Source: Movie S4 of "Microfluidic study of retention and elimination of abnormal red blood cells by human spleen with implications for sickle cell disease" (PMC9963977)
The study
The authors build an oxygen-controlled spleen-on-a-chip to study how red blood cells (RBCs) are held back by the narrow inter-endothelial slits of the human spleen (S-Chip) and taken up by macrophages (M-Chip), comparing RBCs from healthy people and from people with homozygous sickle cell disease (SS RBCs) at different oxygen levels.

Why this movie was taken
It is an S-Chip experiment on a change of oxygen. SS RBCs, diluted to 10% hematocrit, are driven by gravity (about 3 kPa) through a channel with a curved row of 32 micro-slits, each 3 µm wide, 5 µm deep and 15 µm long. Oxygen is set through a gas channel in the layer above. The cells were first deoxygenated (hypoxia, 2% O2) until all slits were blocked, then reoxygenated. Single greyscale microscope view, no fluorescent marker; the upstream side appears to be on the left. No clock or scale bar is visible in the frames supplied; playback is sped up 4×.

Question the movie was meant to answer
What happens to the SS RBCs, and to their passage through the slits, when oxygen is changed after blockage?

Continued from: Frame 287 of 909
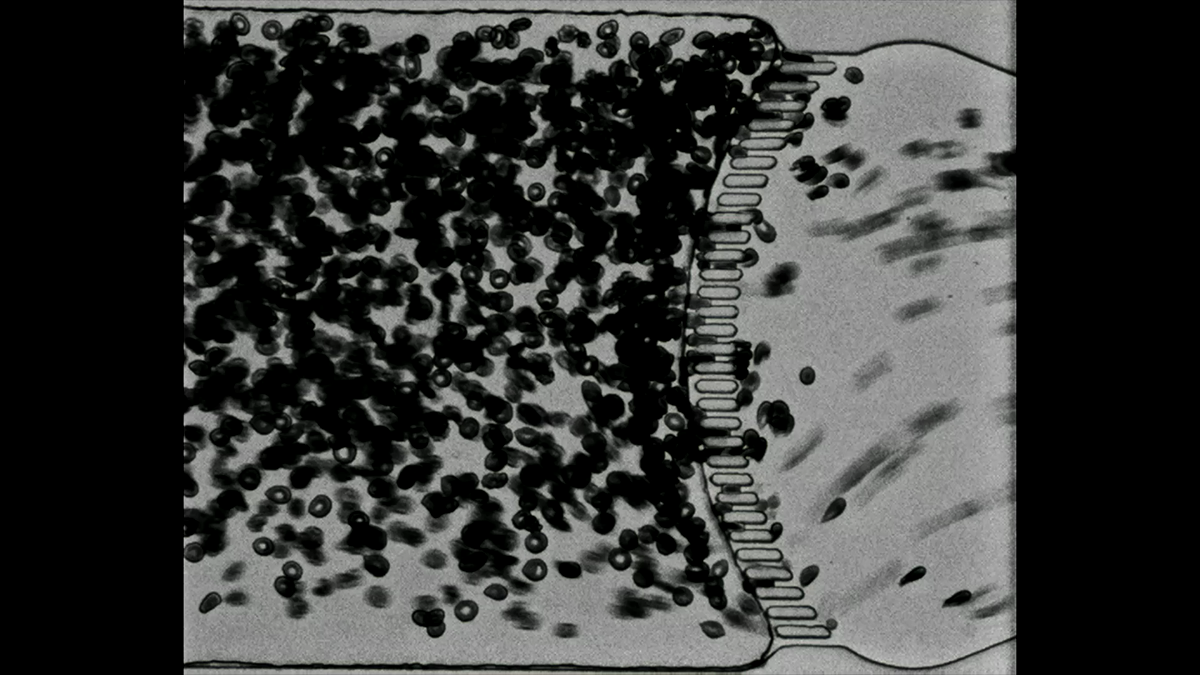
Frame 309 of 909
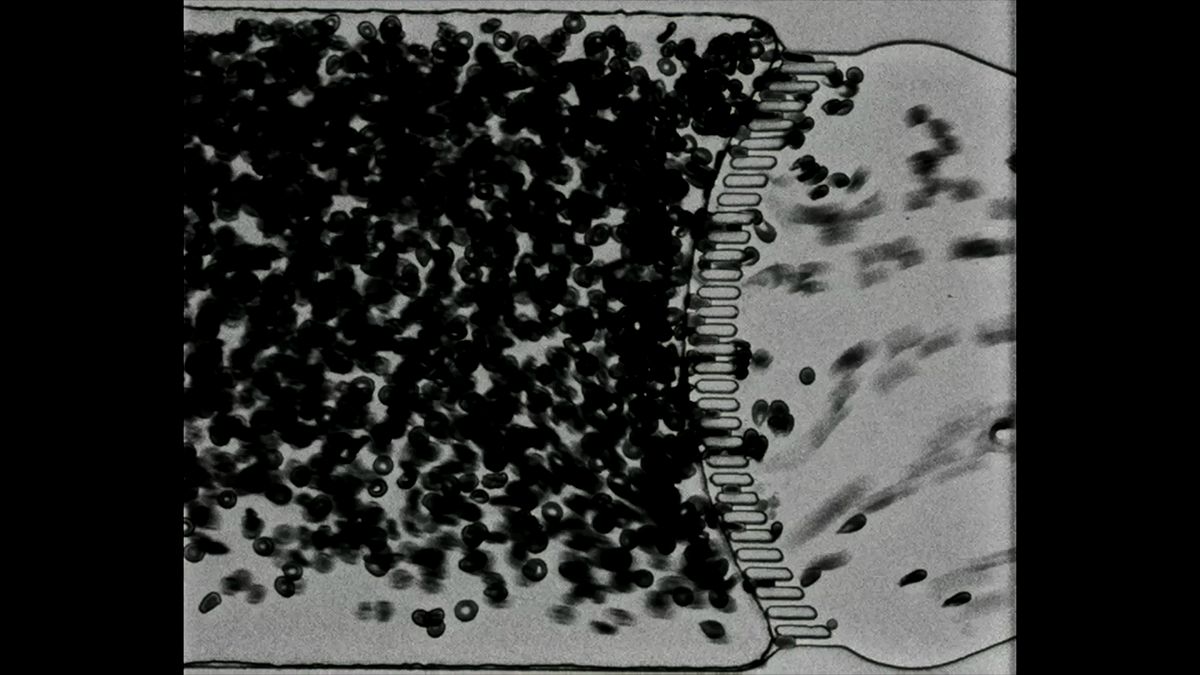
The slits still pass reoxygenated cells, but supply outpaces drainage, so the queue deepens. Upstream, cells crowd closer together and fill most gaps in the lower half, and the packed band thickens at the middle and lower-middle mouths. Only the strip along the lower wall stays sparse, probably reflecting uneven delivery. Resolvable cells are mostly smooth discs or ovals, so crowding remains likelier than renewed sickling.

Downstream, cells form spaced trains along shared paths, one from the middle slits and another curving away from the lower-middle ones. This suggests that open slits pass cells in quick succession, as expected if softened cells fold through with little delay.

Capture is still reversible: the upper cluster swells and sheds cells again, while others gather beyond the topmost slit. One lower teardrop cell slips a short way downstream and turns, then holds, so its attachment probably yields or pivots under flow. Its spindle-shaped neighbours, the lone downstream cell and several floor discs stay put.

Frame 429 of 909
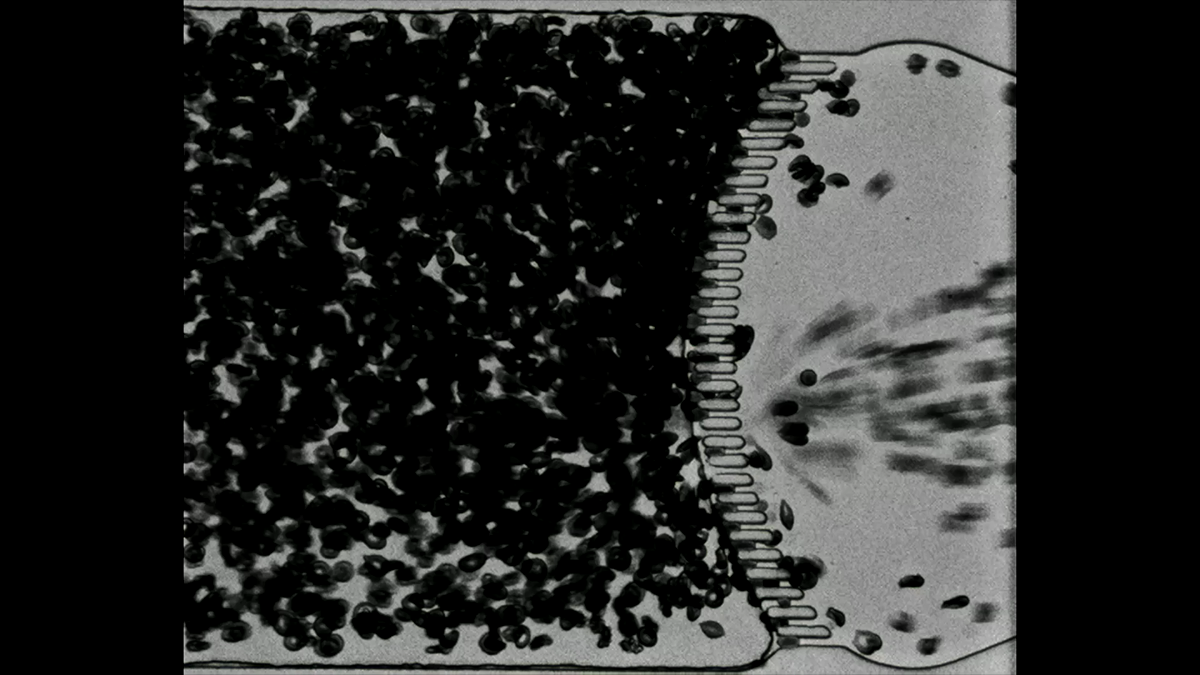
The reoxygenated cells have filled the upstream channel and now cross intermittently, with passage shifting from one group of slits to another. Upstream cover climbs to a plateau by about frame 355. Cells first left along nearly the whole row. Outflow then gathered into a few dense streams from the upper, upper-middle and lower-middle slits, moved to the middle slits, and now fans from a few lower-middle ones; the upper slits release one more batch and then leave an almost empty space beyond them. Such a wide fan suggests neighbouring slits add little fluid to confine it. Cells packed across the upper mouths probably jam and release collectively.

Crowding has not choked the outflow overall. Cells cover more of the downstream side around frames 347 to 385 than at any time before, and still more now than at frame 309, so crowding mainly redistributes passage among slits.

Upstream cells now fill even the lower strip, and many look sharp, hence slow. Resolvable ones remain mostly discs or ovals, favouring crowding over resickling, though overlap hides many shapes.

The long-held middle exit cluster loses its lower cells as the middle slits begin to discharge, so strong local flow probably dislodged them. The lone cell and two lower spindle cells still hold.

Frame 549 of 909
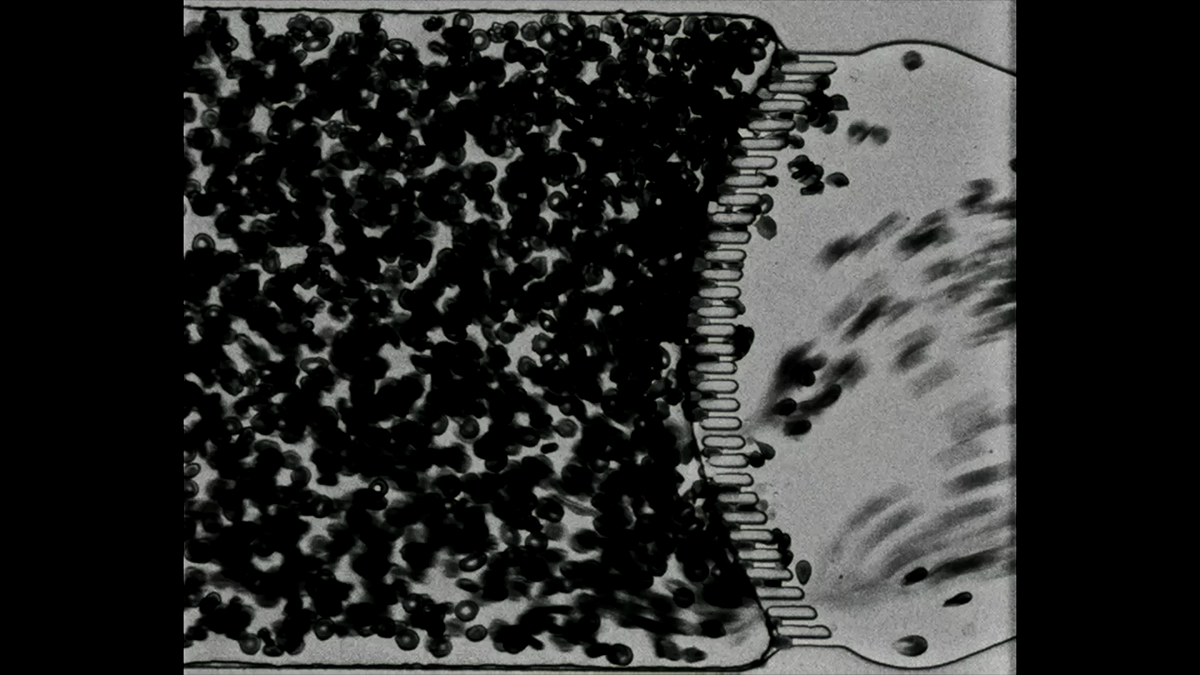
The reoxygenated cells now cross in alternating bursts, mainly through two routes: the middle to lower-middle slits and the lowest slits. Both routes run for most of the interval, but each falls quiet for a while. The lowest slits pause around frames 459 to 475 while a broad lower-middle fan continues; the middle then stops around 489 to 505, outflow narrows almost entirely to the lowest slits, and a dense middle burst follows. Upper slits discharged early and fell quiet, and an upper-middle group released one detached batch, so the jam at the upper mouths is at times released. This supports collective jamming and release over lasting closure or resickling.

Open slits seem to share a limited flow. With the middle quiet, the lowest stream swings steeply into the space beyond it; once the middle discharges, that stream flattens. Upstream, blurred cells repeatedly converge on the lower corner while most others stay sharp, so the packed band probably diverts flow there. The crowd loosens slightly, with gaps opening mainly in its upper half while the lower part stays full.

The lower exit cluster has shed cells, leaving a teardrop, while both lower spindle cells hold. The upper exits keep their clusters.

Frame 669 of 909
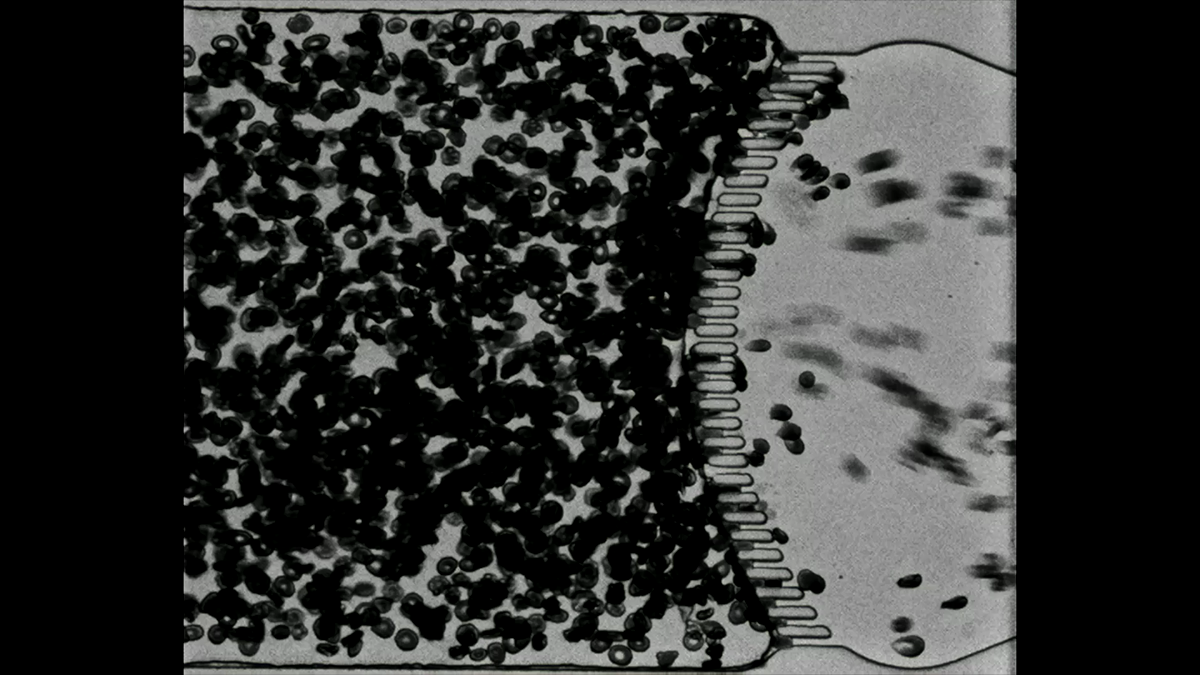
Passage of the reoxygenated cells halts very briefly partway through, then restarts along different routes. At first the middle and lowest slits discharge while upstream cells converge on the lower corner. Around frame 609 cells then become sharp on both sides of the slits at once. Only one recorded image catches this, and those just before and after are full of streaks, so the pause was short. A momentary loss of driving pressure is likelier than many slits jamming and reopening together.

The pause gives the clearest view yet of cells beyond the slits: most are discs or ovals, many with pale centres. This supports melted HbS and recovery of shape after squeezing, although a few look angular.

When flow returns, streams leave upper-middle, middle and lower slits. The band packed behind the upper slits, tight until the pause, loosens right after it and leaves a clear strip at some upper-middle mouths; a stop in flow probably lets a pressure-held jam relax. The cluster long held at the middle exits is also mostly gone at the restart.

Holding outlasts the pause elsewhere: the two lower spindle cells remain, several sharp cells stay beyond the lower-middle slits, and the topmost exits look more crowded.

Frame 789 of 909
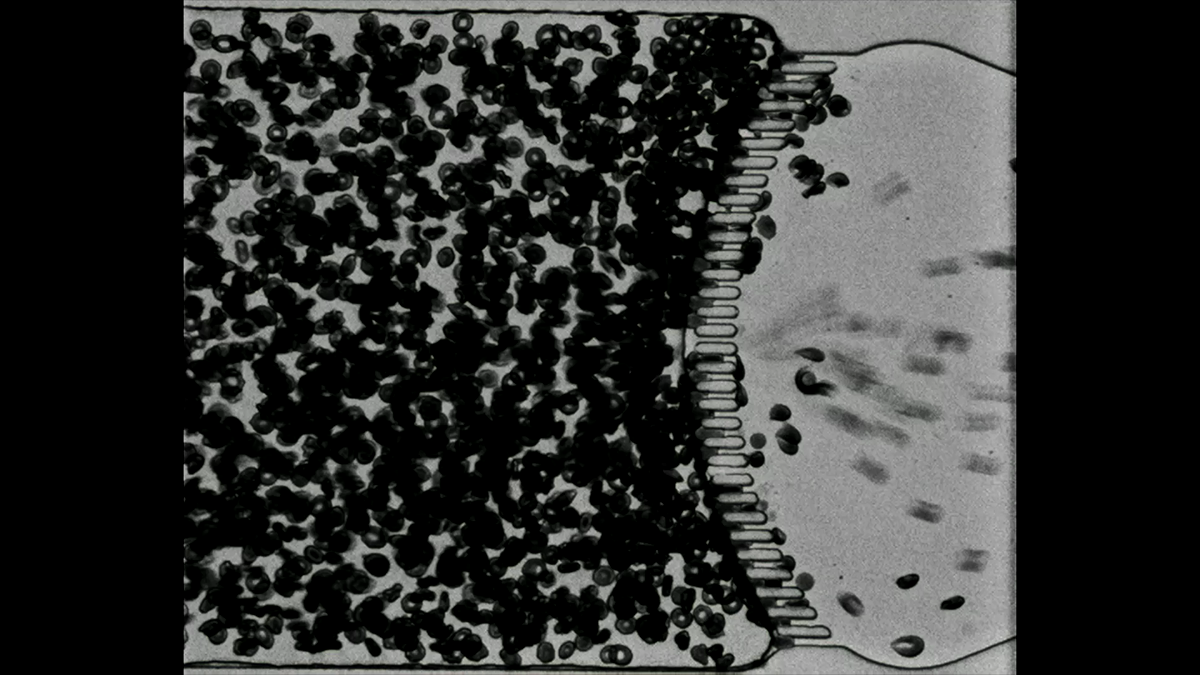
The reoxygenated cells pause once more for a moment, then cross mainly through the middle slits. Just before, a strong stream leaves the lower slits as upstream cells blur toward the lower corner. Around frame 685 cells on both sides are sharp and the downstream streaks vanish, but again in one recorded image only. A second brief whole-channel pause fits fluctuating drive better than slits plugging one by one. Most cells caught downstream are discs, many pale-centred, while a few are crenated, so their HbS probably stays largely melted even though some membranes look abnormal.

After restart, the middle slits keep sending out a broad fan while the upper slits are nearly silent and the lower ones release only scattered cells or a batch. With weak outflow beside them, these jets can spread. Cells at the middle mouths probably leave about as fast as they arrive, since a clear strip persists there, while discs stay packed behind the upper slits and fill the lower corner.

The jet also moves and delivers cells: a teardrop near the middle exits shifts outward and sways beside the lone cell, which has caught a dark passing cell that wraps around it. The lone cell itself is round and paler than before, whereas the lower spindle cells hold and stay dark.

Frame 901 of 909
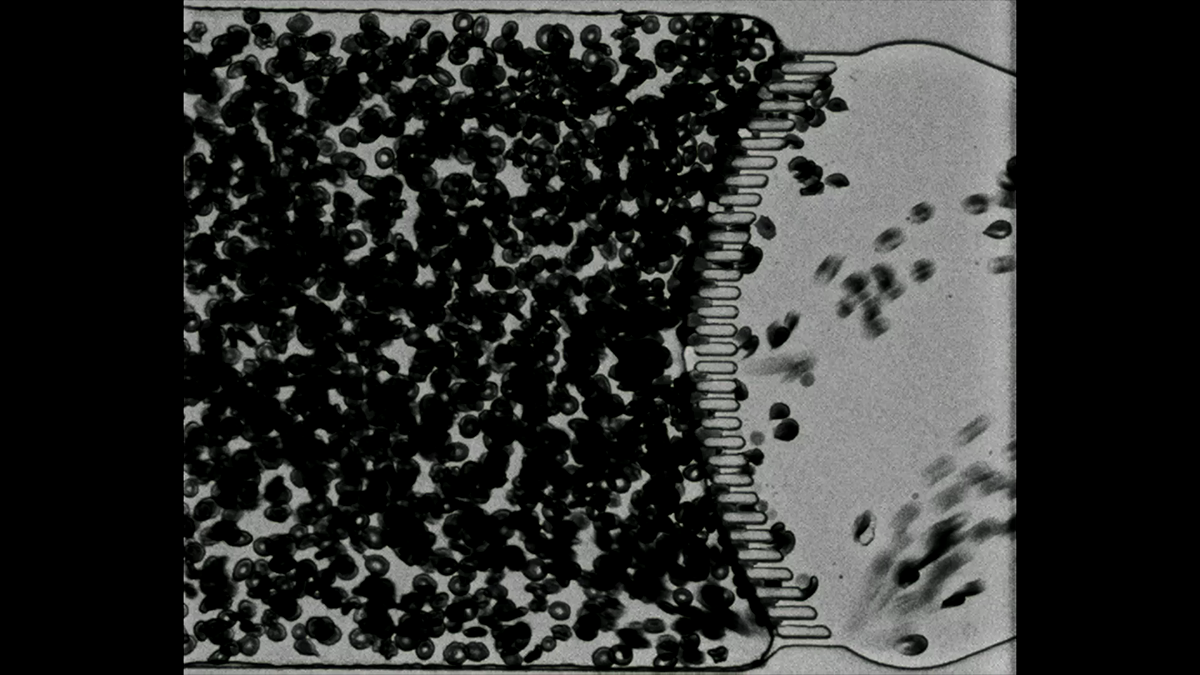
The reoxygenated cells keep crossing in shifting bursts, and the middle route I described last gives way to others. Outflow moves to the lower-middle slits and pauses briefly around frame 819, again in a single recorded image, with mostly smooth discs sharp beyond the slits. It restarts there before shifting mainly to the lowest slits, where upstream cells converge in blurs, while a slower, oblique train leaves the middle. Both streams bend into the quiet space beyond the upper slits, as expected if those contribute little fluid. Crowding and fluctuating drive still explain this better than resickling.

Some held cells are fading. The dark companions of the lone cell are swept off, leaving a round cell that steadily pales, and a round cell at the lower exits fades far more, while both spindle cells stay dark and hold. Haemoglobin gives these cells most of their contrast, so the fading cells are probably leaking it, although swelling or rounding could add to the effect.

Near the lower slits, a nearly empty, thin-outlined cell with a tail appears by frame 805 where nothing was held just before, then swings on its attachment and catches passing cells. It is therefore probably an already lysed ghost that arrived with the flow, not a held cell bursting in place.

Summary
Each slit tests whether a red cell can fold through a narrow gap. Deoxygenated HbS forms stiff fibres, so sickled cells plug the slits and trap others behind them; oxygen favours melting of those fibres. Times are frame numbers, since no clock is visible.

At frame 1, angular and crescent-shaped cells lie upstream of a thick pile along the whole row. From about frame 85 cells unsickle in place and a few slip out beyond the upper and middle slits; by frame 115 the lower end of the pile has cleared. By frame 153 the jam is breaking along the row, and through frames 167–189 cells stream from many slits as fresh suspension arrives.

The upstream crowd thins a little until about frame 241, then fills the channel by about frame 355. Downstream traffic is densest around frames 347–385. Passage then shifts between slit groups, with three brief whole-channel pauses (near frames 609, 685 and 819). Flow continues at frame 901, though the crowd remains dense and some cells never leave.

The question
Reoxygenation is followed by unsickling and by renewed passage through the slits. Frames 1 to 115 show floor cells regaining smooth shapes without moving; frames 115 to 175 show the pile breaking up and cells leaving along much of the row. In the companion hypoxia movie, which ends with the same cells in the same places, the pile persists and thickens. The movie therefore answers clearly that hypoxic blockage is largely reversible, as other work on narrow microgates also describes (PMC5367819).

It answers only partly why. Softening is inferred from shape and passage, since neither polymer nor local oxygen is measured, and no parallel channel stayed hypoxic. Recovery is also incomplete: oxygenated healthy cells, in another movie, crowd just as densely yet leave along nearly every slit, whereas here outflow is confined to a few groups of slits (frames 399–901) and a few cells remain misshapen.

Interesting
1. Attachment outlasts unsickling. Two cells beyond the lower slits occupy nearly the same places at frames 1 and 901, and the companion hypoxia movie shows them being caught there before reoxygenation. Persistence is certain, its cause is not. Test by tracking individual cells on differently coated walls, with adhesion blockers, and with healthy cells.

2. Softened cells still jam collectively. Outflow switches between slit groups, and the band behind the upper slits loosens straight after the first pause. Switching is clear; each pause appears in one recorded image, so it was short, and pressure fluctuation is only the likeliest cause. Record pressure and per-slit flux while varying hematocrit, using oxygenated healthy cells as controls.

3. Cells differ in sickling, recovery and haemoglobin content. Some are smooth discs under hypoxia, while a few stay crenated after reoxygenation. Two round held cells pale steadily late in the movie while the two spindle cells stay dark, and an almost empty cell arrives by frame 805. A held round cell also fades in the hypoxia movie, so reoxygenation is not required. Variable fetal haemoglobin, HbS concentration or membrane damage could explain the variation. The fading is measured, haemoglobin loss is the likely reading. Test with fetal-haemoglobin staining, density fractionation and single-cell haemoglobin absorbance.

